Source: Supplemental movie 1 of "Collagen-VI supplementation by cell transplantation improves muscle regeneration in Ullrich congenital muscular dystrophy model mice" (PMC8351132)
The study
Ullrich congenital muscular dystrophy is caused by mutations in the collagen VI (COL6) genes. The authors test what COL6 from mesenchymal stromal cells (MSCs) does to muscle cells, by transplanting MSCs into Col6a1-knockout mice and by co-culturing MSCs with muscle satellite cells (MuSCs) in a dish.

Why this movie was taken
It belongs to the co-culture experiments. Primary MuSCs from Col6a1-knockout mice, which can fuse into multinucleated myotubes, are grown with iMSCs, human MSCs made from healthy-donor induced pluripotent stem cells, which produce COL6. The culture is first kept in growth medium for 3 days, then in differentiation medium; the movie is from day 10 of co-culture. A companion movie shows the same MuSCs with COL6A1-knockout iMSCs. This is a single-panel light-microscope view of living cells with no fluorescent marker; the pink tint does not report anything. No clock or scale bar is visible in the frames supplied, and frame interval and scale are not given.

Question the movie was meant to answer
What do the muscle cells in this co-culture look like, and how do they behave over the clip?

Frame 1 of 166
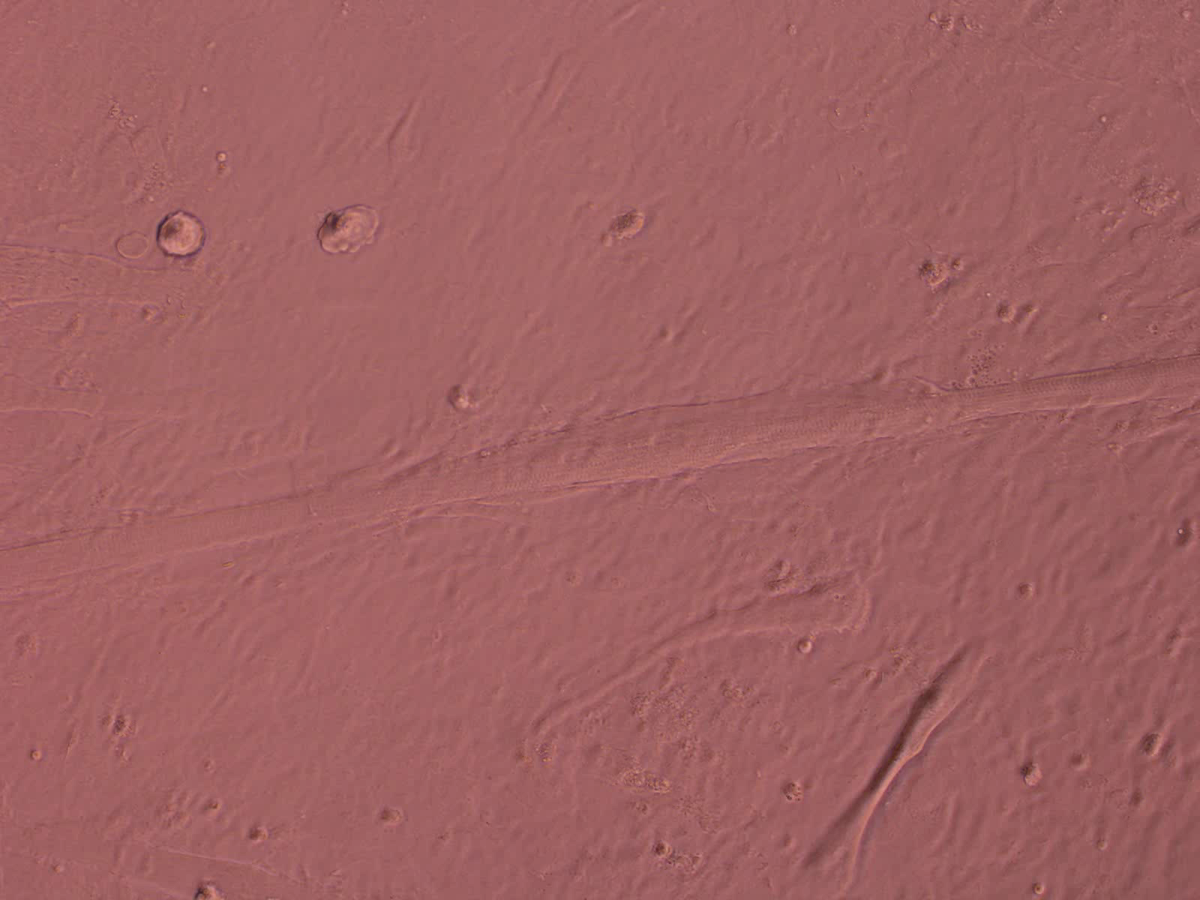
Satellite cells from Col6a1-knockout muscle have built at least one large, mature myotube here: a single broad, straight fibre crosses the whole field, far longer than the mononucleated cells around it, as expected if many myoblasts fused end to end. Fine, regular cross-bands run along its thicker stretch, so its actin and myosin are already packed into sarcomeres aligned across neighbouring myofibrils. Fibres at this stage can often twitch in culture, when membrane depolarisation releases calcium from the sarcoplasmic reticulum and myosin pulls on actin; a single frame cannot show whether this one does.

The fibre lies on or within a nearly confluent, flat, wrinkled layer, probably the iMSCs and the matrix they have deposited. These cells supply the collagen VI that the muscle cells cannot make; in muscle, it links the cell surface and basement membrane to the surrounding matrix and supports satellite cells. Without markers, neither the collagen nor each cell's identity can be confirmed. A slender spindle-shaped cell, perhaps a smaller myotube or unfused myoblast, lies apart from the fibre, and the few rounded, blebbed cells are probably detaching or dying.

The clip can now test whether this sarcomere-bearing fibre contracts; the collagen VI effect itself needs the knockout-iMSC companion.

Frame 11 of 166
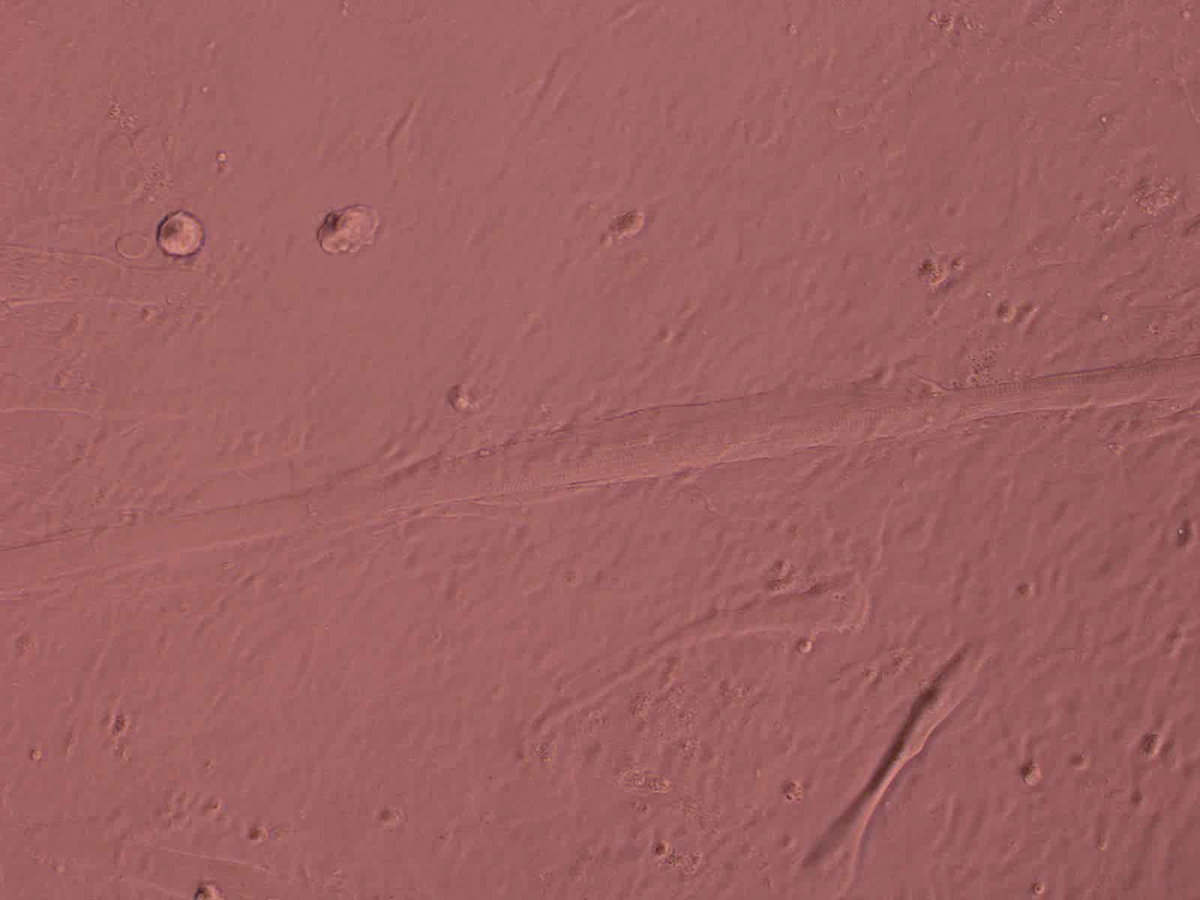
The myotube is contracting. It starts the clip already shortened, lets go by the third frame, and shortens again around frames 6–8 before easing back by frame 11. In the first contraction the two halves of the thick stretch draw toward each other, while the cells farther away stay put, so the movement comes from the fibre and not from a shift of the dish. The sarcomeres seen in the first frame are therefore working: calcium is probably being released and letting myosin pull on actin.

The movement is small. The thick stretch shortens by about 1.5%, probably because the fibre is fixed to the layer and at ends outside the field, so most of its force goes into tension. Between the two contractions the thick stretch is briefly longer than it is later at rest, as if the flanking parts were still pulling on it. The second contraction is more local: the middle shifts strongly but the fibre as a whole shortens less, so the sarcomeres are not all recruited equally. The spindle-shaped and rounded cells do not move with it.

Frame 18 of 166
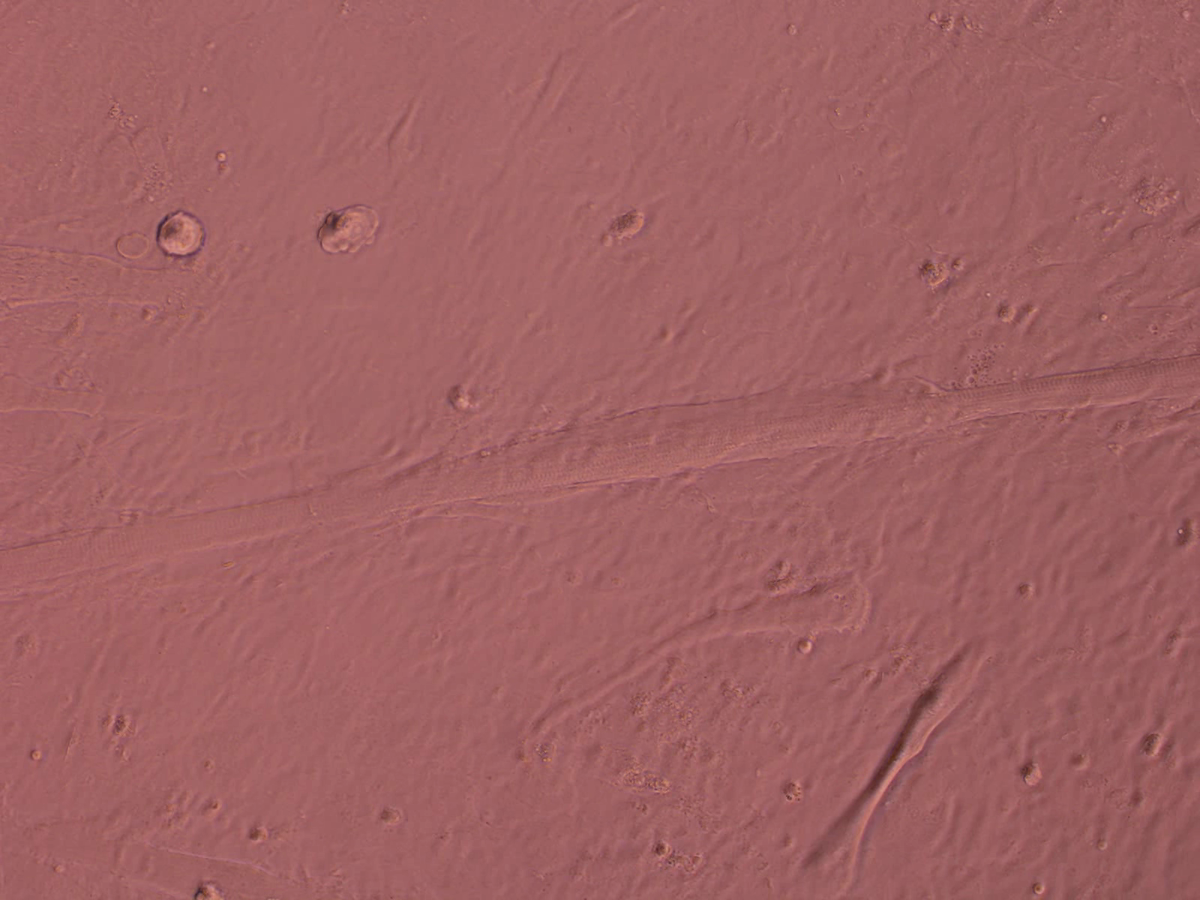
The myotube rests for several frames and then contracts abruptly at frame 18. From one frame to the next the thick stretch shortens by about 2%, with the part on the junction side and the part toward the far end moving toward each other. The whole moving region starts within that one frame step, so no travelling wave can be resolved. That is what a fast membrane action potential would give, by triggering calcium release along the fibre almost at once, although a wave faster than the frame rate would look the same.

The granular patch on the fibre's upper border is carried along, so the fibre is mechanically tied to the material beside it. The cross-bands can now be followed well beyond the thick stretch, which suggests that sarcomeres are aligned along much of the fibre; the sharper view is recovered image detail, since assembly takes hours to days. A broad, faintly lined process near the two rounded cells may be the end of a second myotube, and it does not twitch with this one. The spindle-shaped and rounded cells are still.

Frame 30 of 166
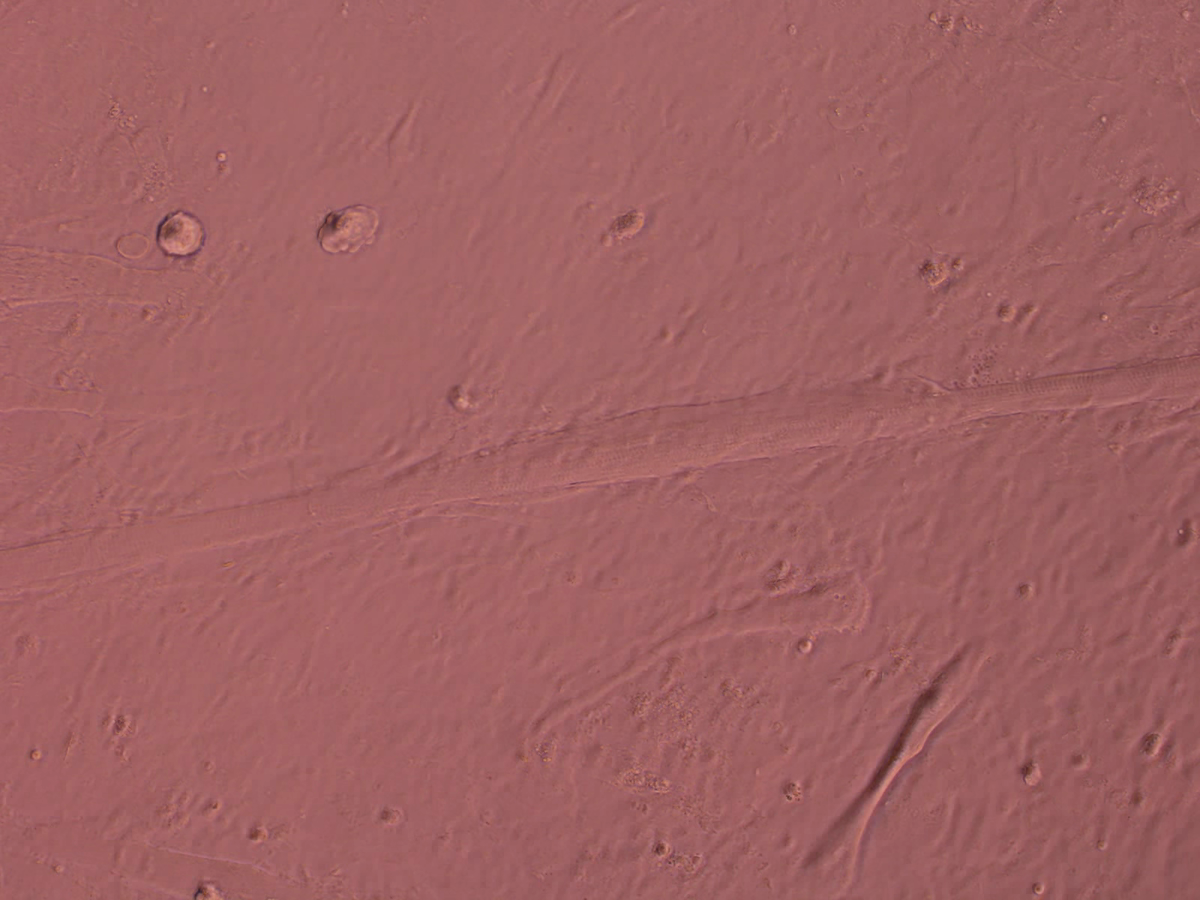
The myotube contracts twice more, peaking at frames 19 and 27, and lets go within two or three frames each time. A regular contract-and-release cycle like this implies that calcium is both released and pumped back into the sarcoplasmic reticulum, which frees and then blocks actin again.

After each contraction, around frames 22 and 29–30, the thick stretch does not simply return to rest but lengthens slightly past it, by a little under 1%. The flanks are then drawn outward with the granular patch on the upper border. The likely reason is uneven timing: the middle shortens first and stretches the flanks, then the flanks keep pulling after the middle has relaxed. Elastic recoil of the fibre and its attachments could add to this.

The spindle-shaped cell, the two rounded cells and the possible second myotube do not move in step, so the activity belongs to this one fibre. Its fading cross-bands toward the end reflect lost image detail, not sarcomeres coming apart.

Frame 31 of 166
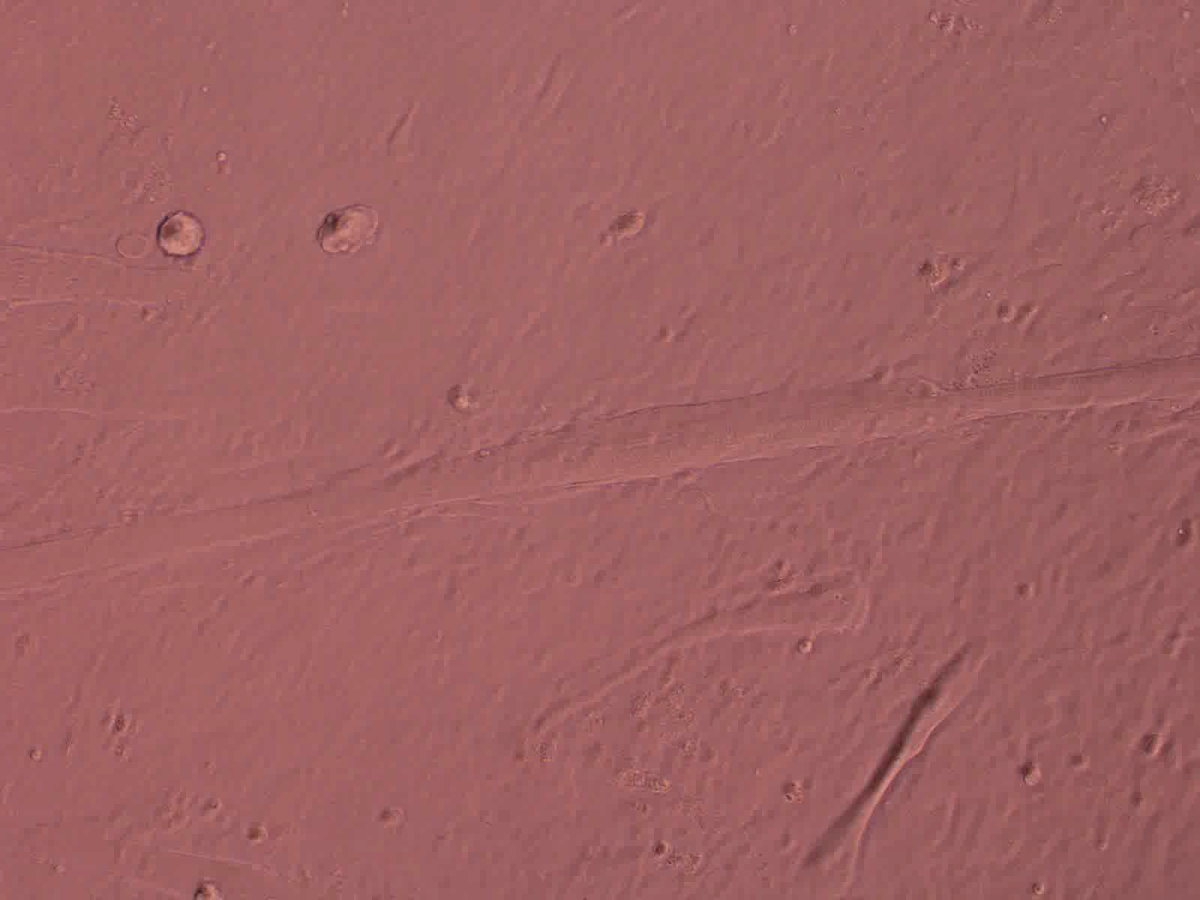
The stretched middle of the myotube starts to shorten again across this single-frame step. In the previous frame its thick stretch was longer than at rest, with the flanks pulled outward; now the two sides are closer together. This could be elastic return or the first frame of the next contraction, and one step cannot separate them.

The cross-bands fade abruptly along the fibre, but fine texture in the surrounding layer fades in the same step, which points to video compression. Sarcomeres could not disassemble across the whole fibre in one frame. The spindle-shaped cell, the rounded cells and the possible second myotube do not move with the fibre.

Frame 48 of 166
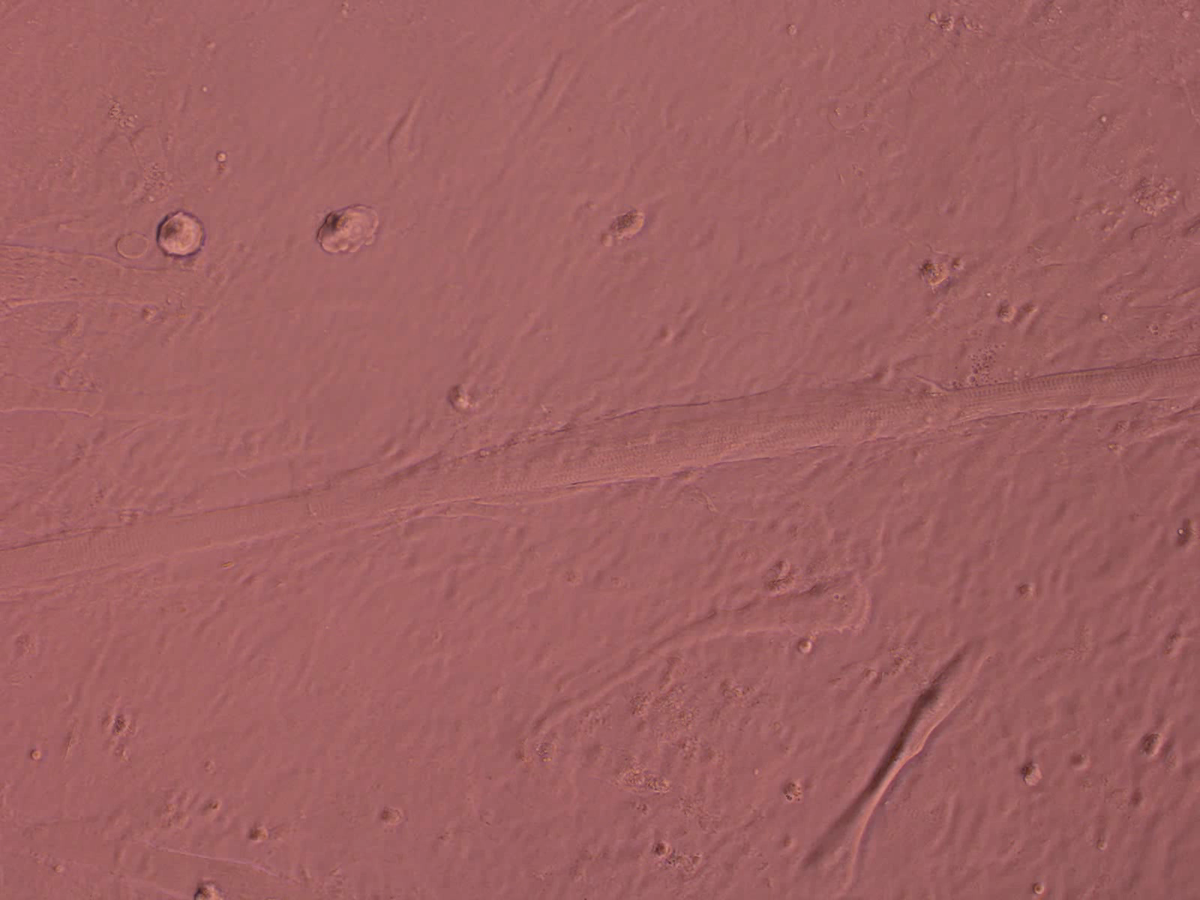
The myotube contracts twice, at about frames 32 and 39, and then falls quiet. These shortenings are weaker than the earlier ones, a little over 1% of the thick stretch against about 2%, although image detail is poor here. Each is followed by a small lengthening of the middle as the flanks pull back. From about frame 43 the fibre drifts slowly to a steady resting length, reached by the end of the interval.

A run of contractions followed by a pause suggests bursts of electrical activity, separated by periods when the membrane stays below threshold. Fatigue or a drained calcium store could also weaken and stop a burst; the movie reports neither voltage nor calcium.

The cross-bands reappear, crisp and regular, in the same step that sharpens texture across the surrounding layer, so their earlier loss came from compression. The possible second myotube and the spindle-shaped cell do not join in, and there is no sign of fusion or migration.

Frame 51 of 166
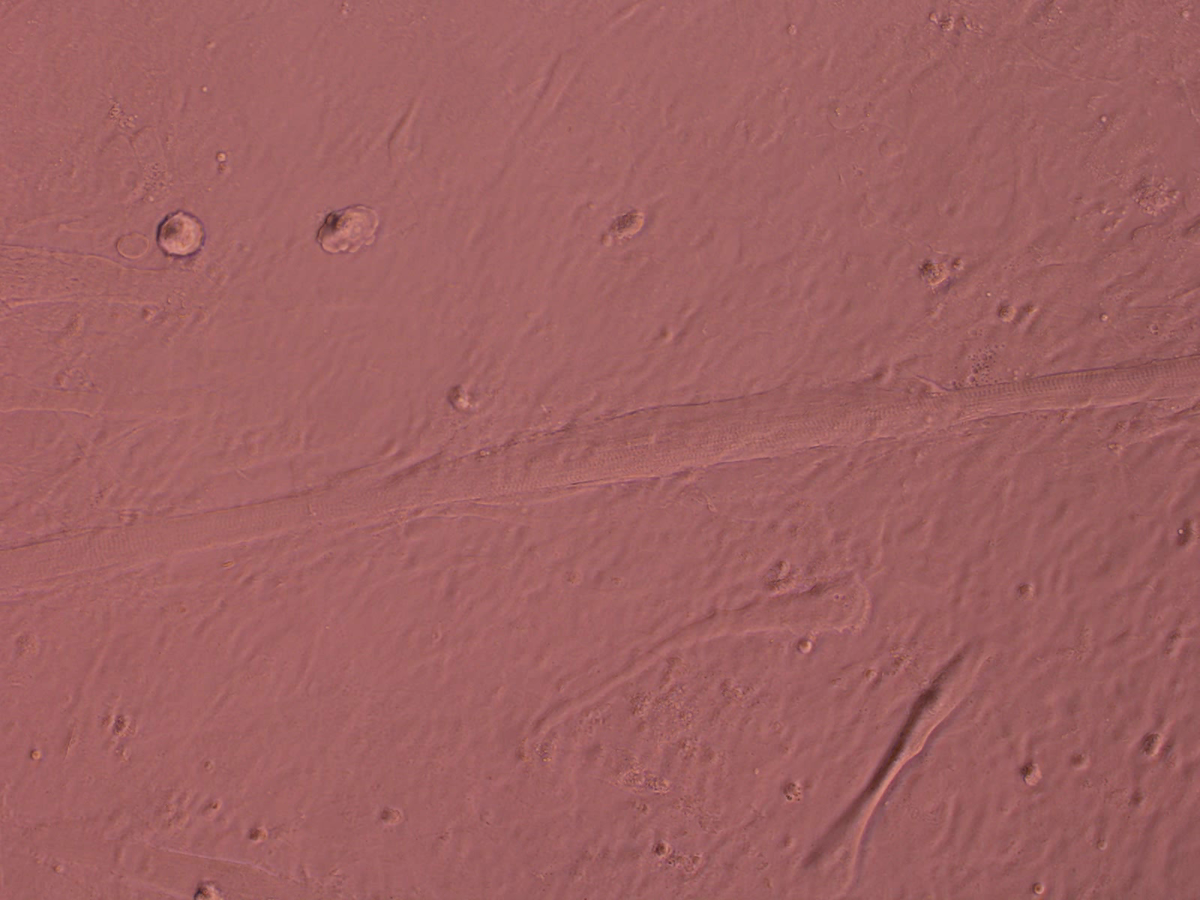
The myotube rests through this short interval. The thick stretch holds a constant length, and the granular patch on the upper border, which every strong contraction carries along, stays put. This is the pause between bursts that began as the last contractions died away, so the stillness is not a failure of the contractile machinery: the same fibre was shortening a few frames earlier. The simplest reading is that its membrane is not firing and calcium is back in the sarcoplasmic reticulum.

The cross-bands stay in register and are easier to follow through the thinner stretch near the junction-like mark. With the fibre's length unchanged, this is recovered image detail rather than new sarcomere assembly. The possible second myotube, the spindle-shaped cell and the rounded cells are also unchanged.

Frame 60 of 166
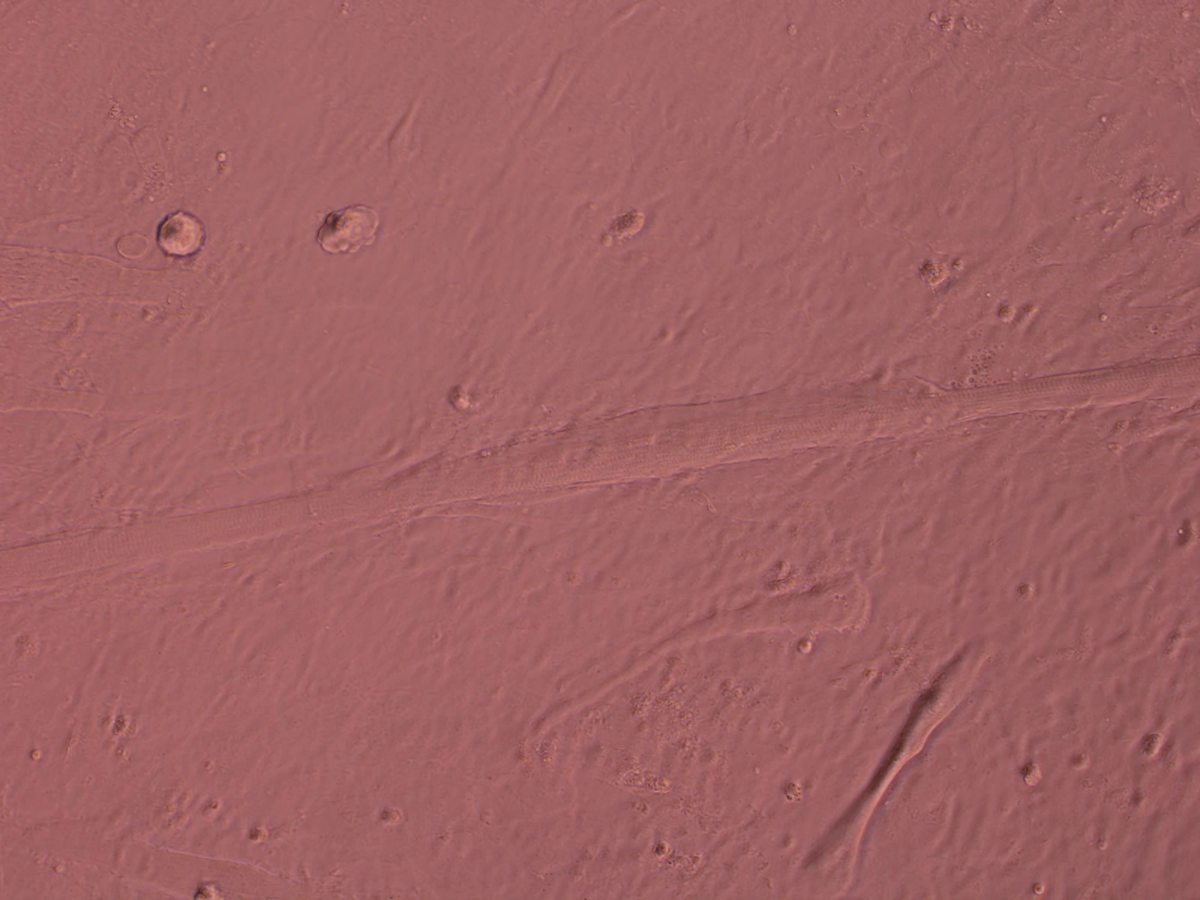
The myotube stays at rest until about frame 58, then fires again: it begins to shorten at frame 59 and by frame 60 is strongly contracted. The thick stretch is about 2% shorter than at rest and also slightly wider. A fibre of nearly constant volume must thicken where it shortens, so the two changes together show real contraction rather than a shift in focus. The flanks, including the part just beside the thick stretch on the junction side, are stretched at the same moment. In other cultured myotubes, likewise, weak regions have been seen to lengthen while their neighbours contract (PMC4726327).

The pause lasted more than ten frames, far longer than any one contraction, so the fibre is working in bursts. Between it and the spindle-shaped cell lies a long, flat cell with a broad, rounded end, perhaps an iMSC, and this end neither advances nor retracts. The granular material near it, possibly vesicles or debris, also stays put. The pull therefore fades within a short distance of the fibre.

